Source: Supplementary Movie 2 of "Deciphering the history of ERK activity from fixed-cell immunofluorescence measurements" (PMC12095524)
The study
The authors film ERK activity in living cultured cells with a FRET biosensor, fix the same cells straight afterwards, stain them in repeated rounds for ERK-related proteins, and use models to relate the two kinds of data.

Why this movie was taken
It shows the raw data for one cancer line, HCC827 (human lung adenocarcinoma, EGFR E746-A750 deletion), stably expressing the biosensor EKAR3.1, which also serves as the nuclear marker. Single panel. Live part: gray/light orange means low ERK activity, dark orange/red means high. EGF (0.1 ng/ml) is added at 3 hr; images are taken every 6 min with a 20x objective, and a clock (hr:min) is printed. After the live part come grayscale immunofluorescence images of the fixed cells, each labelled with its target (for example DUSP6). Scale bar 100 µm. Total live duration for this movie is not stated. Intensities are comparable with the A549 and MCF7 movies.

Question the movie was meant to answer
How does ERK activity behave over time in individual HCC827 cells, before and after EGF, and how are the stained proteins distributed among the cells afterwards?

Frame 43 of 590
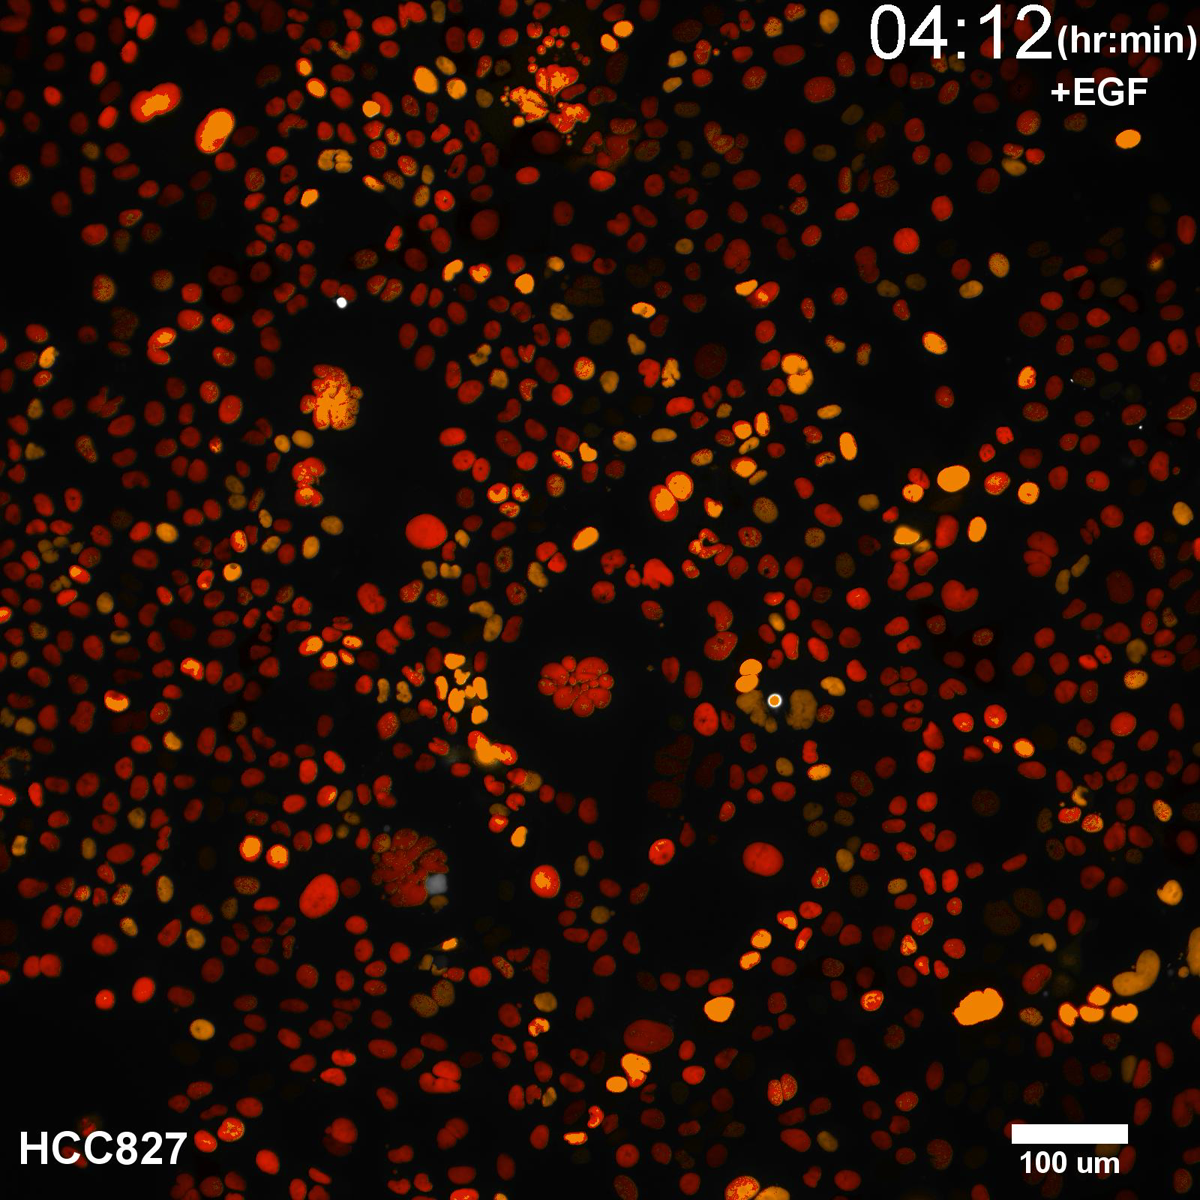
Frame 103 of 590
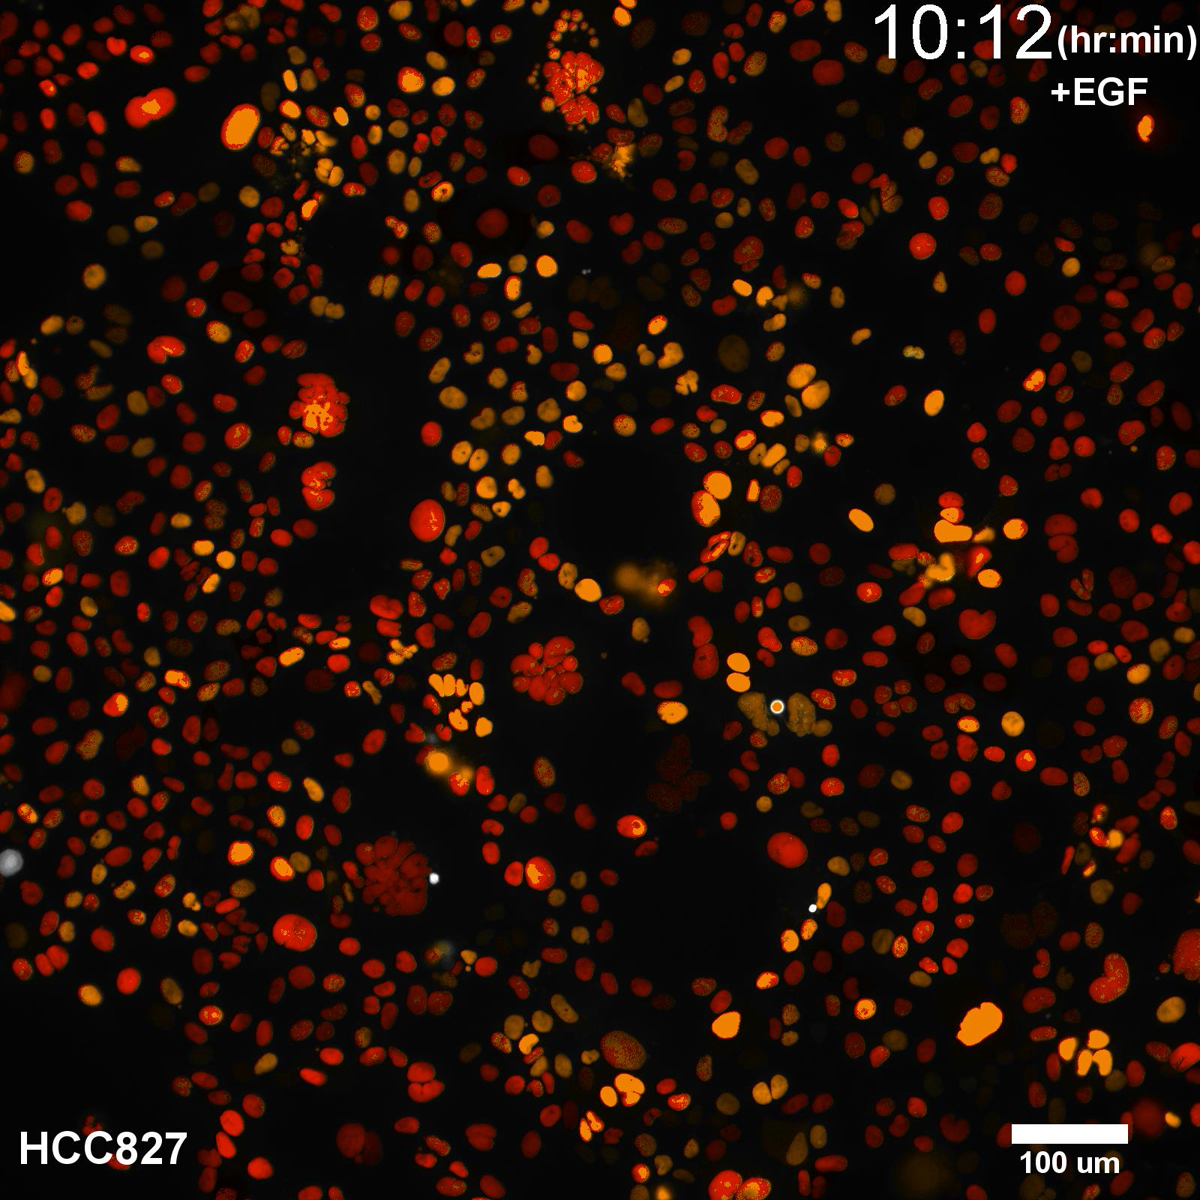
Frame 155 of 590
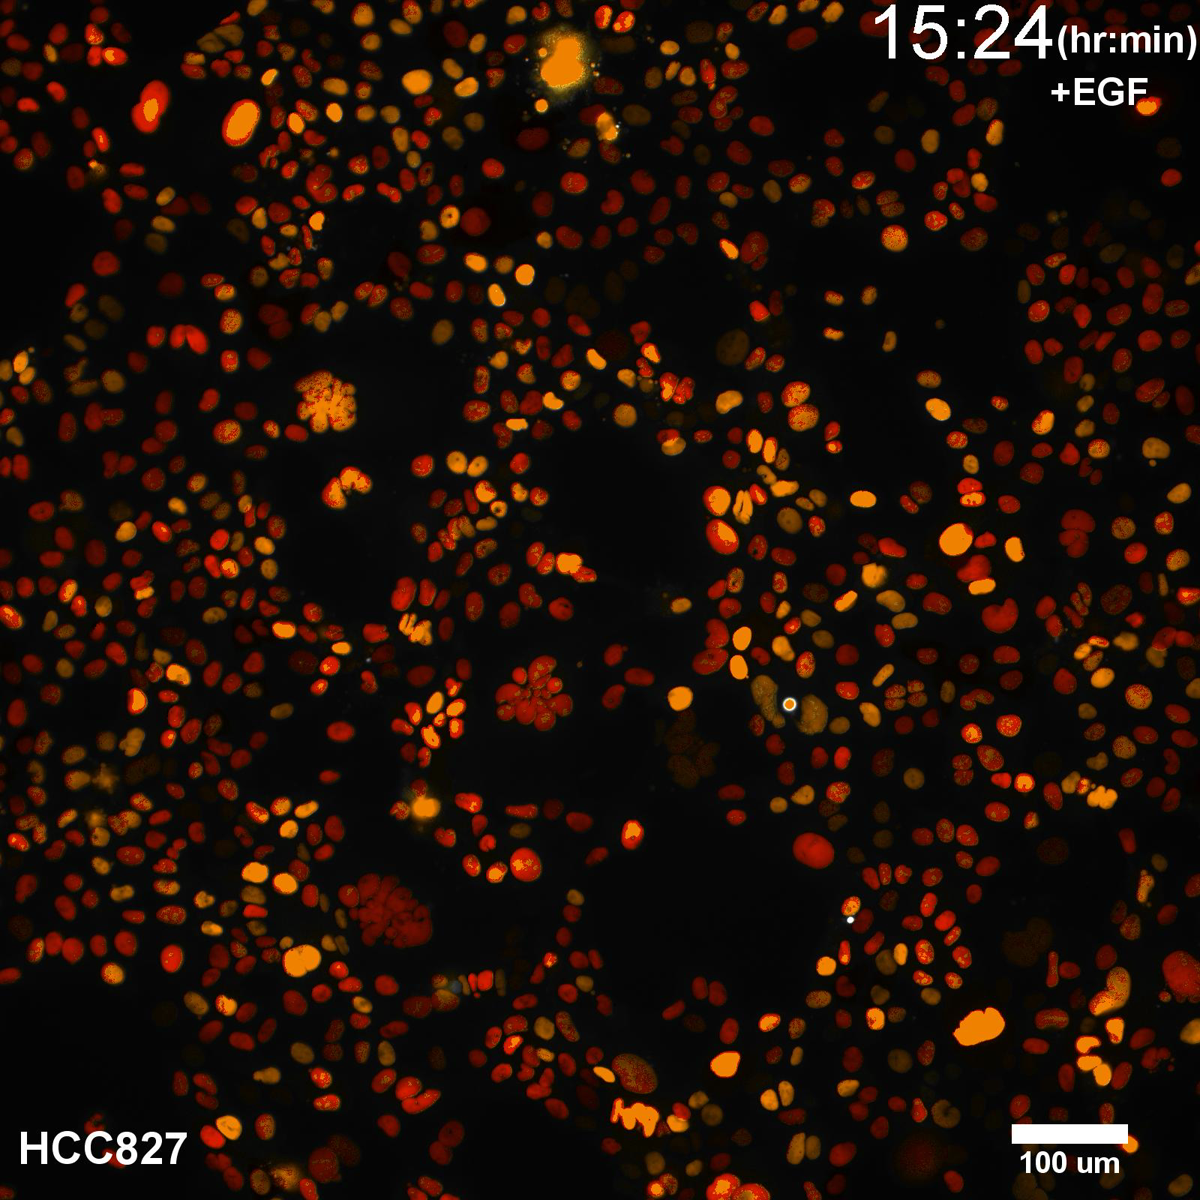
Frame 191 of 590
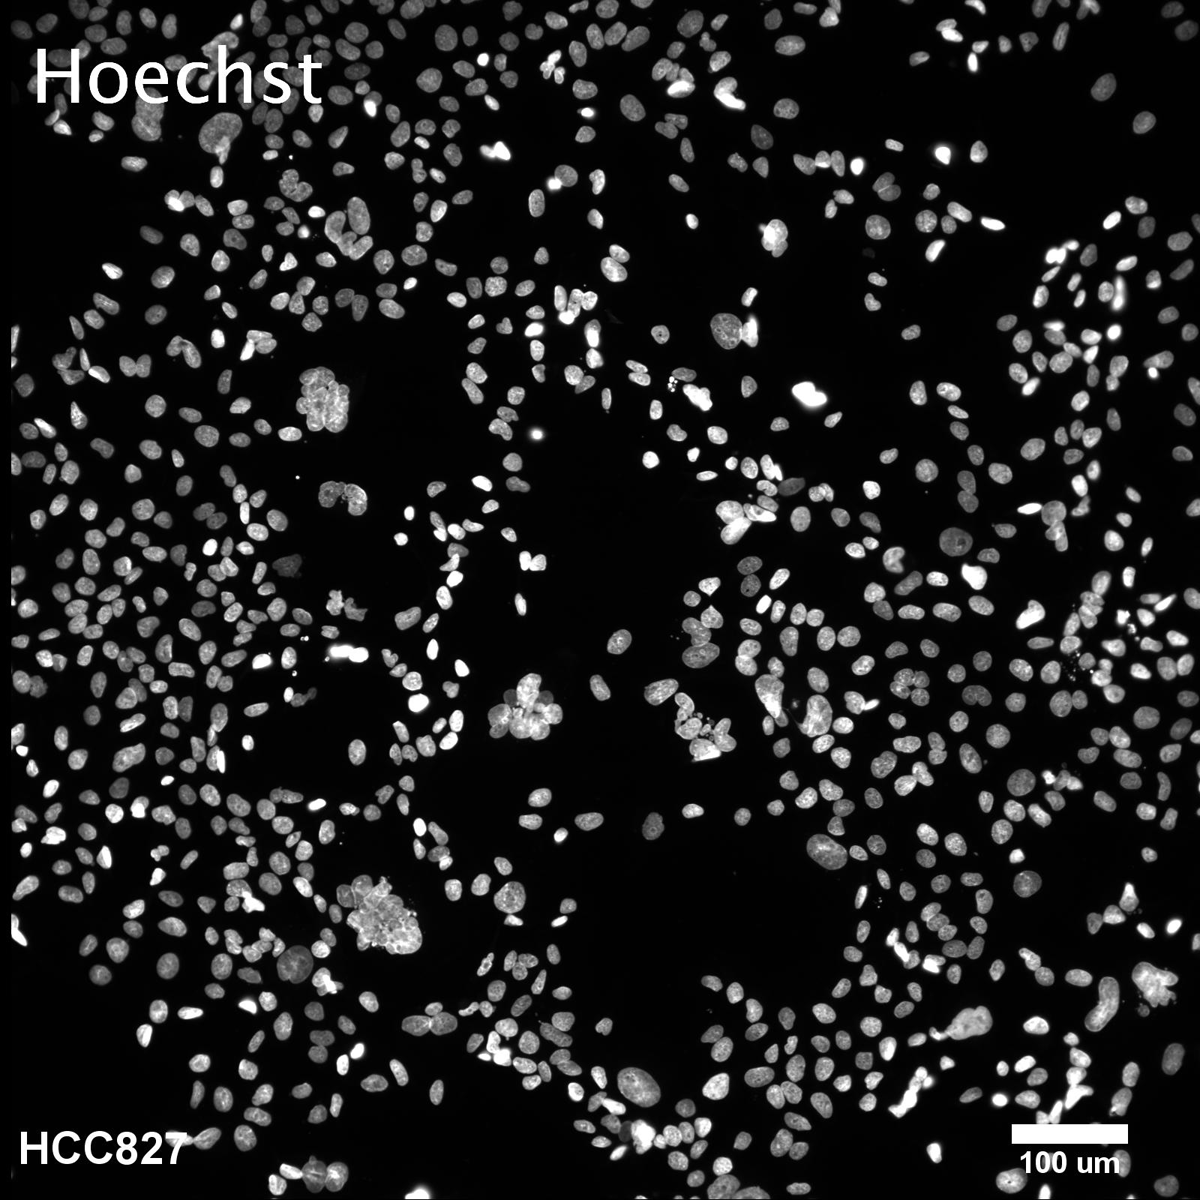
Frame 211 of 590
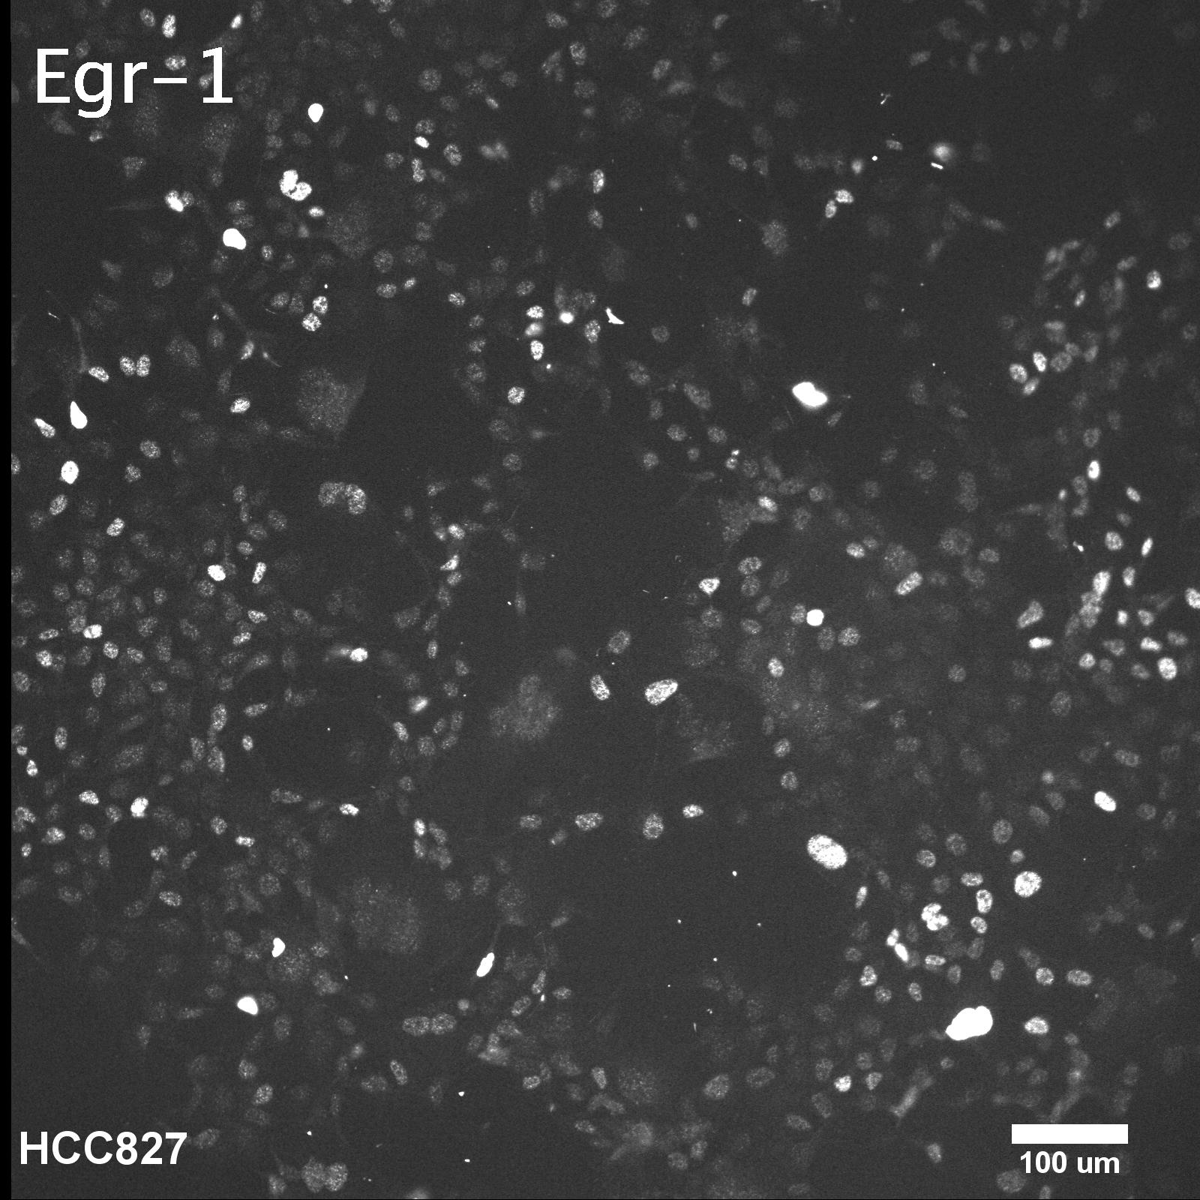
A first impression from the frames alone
Low ERK patch forms beside a dying lobed nucleus and an opening gap. Seen: a lobed nucleus crumples from about 08:50 and a gap opens. By about 09:42-10:12 most nuclei bordering and above the gap read low, while the field as a whole is mostly high. The patch is mixed again later. From other epithelia: apoptotic cells usually raise ERK in their neighbours. Inference: in cells driven by mutant EGFR, neighbours could show a refractory or feedback phase, lose contact or ligand input, or respond to released tension, giving the opposite sign. The order of death, gap opening and ERK fall is not established.

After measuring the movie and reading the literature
ERK drops around dying HCC827 cancer cells
In one film of HCC827 lung cancer cells, ERK activity averaged over the neighbours within about 70 micrometres fell below its earlier level after 17 of 18 cell deaths and recovered within a few hours, although only about a third of individual neighbours fell strongly.

What cannot be tested here comes first: there is no perturbation, caspase marker or second HCC827 field, and the other movies gave no usable deaths. The cause is therefore inferred.

HCC827 cells carry an activated EGFR and most nuclei in this movie read high ERK. The first reader saw a low-ERK patch by a gap and a dying lobed nucleus. The patch is real, but its centre is a small nucleus at about (494,430) that crumples and floats away at frames 92-98. Neighbours first redden, then go low together; 19 of 21 tracked neighbours fall below their own earlier level. The gap was opening well before.

Is it a rule in this field? I picked 18 deaths in the red channel, without ERK hue. Mean neighbour ERK fell after 17 of 18; random places did not do this (p about 5e-5). A tracked-cell repeat with a null taken away from deaths gave 17 of 18 again, but only 7 pass individually and 72 of 212 cells fall strongly. So it is a reliable average with uneven single events. The fall reaches about 70 um and lasts 70-90 min; neighbour brightness hardly changes, which argues against tinting by the corpse. Conversely, 10 of the 24 deepest collective falls lie at catalogued deaths (chance 4.5%); 14 do not.

Known biology is a death-triggered ERK rise in neighbours (also). A small rise does precede the fall here (13 of 18 deaths, p = 0.003). But depth of fall is unrelated to size of rise: the five deaths without a rise fall just as far. Collective ERK peaks away from known deaths are also followed by a dip (17 of 27). These results weaken a simple pulse-then-undershoot account. Cells already at the display ceiling could hide a rise, so feedback remains my leading reading (about 45%), with direct suppression (about 30%) and death-synchronised intrinsic cycles (about 15%) open. I do not claim cell-line specificity: A549 lacks the post-peak dip, but its peaks are less than half as strong.

The paper mentions no such response and calls HCC827 activity disorganised; its spatial figures do not align to deaths. The nearest paper I opened, PMC7498266, reports rises in MCF10A. What is left as new is the fall below baseline. The original Gagliardi and Valon papers were not available to me.

Next: raw FRET traces aligned to every death in all HCC827 wells, with and without EGFR or ADAM17 inhibition, and single-cell ablation.

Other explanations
1. Direct local suppression (lost contact or ligand source, released tension, inhibitor from the corpse), about 30%. For: the fall is independent of the rise. Against: a rise does precede on average.
2. Death merely synchronises HCC827's own excitable on-off cycles, whose off-phase follows any collective peak, about 15%. For: dips follow peaks away from deaths (17 of 27). Against: not all deaths show a rise. Overlaps with the best explanation.
3. Optical tint from the orange blurred corpse, about 4%. Against: neighbour brightness up at most 6% briefly, then 0.98-1.02 while the trough persists; background changes about 2 grey levels or less.
4. Gap opening or edge, about 3%. Against: gap opened earlier; troughs centre on deaths elsewhere.
5. Chance synchrony, under 2%.
6. Low ERK causes the death, about 2%. Against: neighbours are at baseline until condensation.

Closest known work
Nearest opened: PMC7498266 (Aikin 2020): nine spontaneous deaths in serum-starved MCF10A followed by ERK waves in neighbours; its oncogene-driven waves need ADAM17, AREG and EGFR. Same: death, then neighbour ERK rise. Left as new: a fall below the earlier level, in a line with high baseline ERK.
PMC9499537 (opened, passages): ERK waves from apoptotic cells in human colon monolayers; 'refractory zone' refers to death, not low ERK. Its figures were not viewed.
PMC11308913 (opened, passages): ARCOS protocol for these waves; activity is detrended and binarised, so an undershoot would not be scored.
Gagliardi and Valon originals: cited there, not found or opened; they could contain a trough.
PMC5206726, PMC3774369 (abstracts only): ERK negative feedback and hour-scale oscillation.

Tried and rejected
Lobed nucleus as the centre. Track-end death detectors (few true deaths, mostly linking errors). First A549 detector gave duplicates and MCF10A timed out; reruns gave no usable death set. Pulse size as predictor of trough depth: no correlation. Death specificity of the post-peak dip: not shown. Cell-line specificity: withdrawn, because A549 peaks are weaker and MCF10A was unregistered and defocuses. A549 also shows a small post-minus-pre difference around collective troughs (-0.112 +/- 0.047). With a window nearer to nuclear loss, no rise was seen (-0.03, 7 of 18); the rise appears in the earlier window. Drift small; jumps at 31, 131, 171 registered; no repeated live frames. Catalogue was picked by eye from one detector and is incomplete.

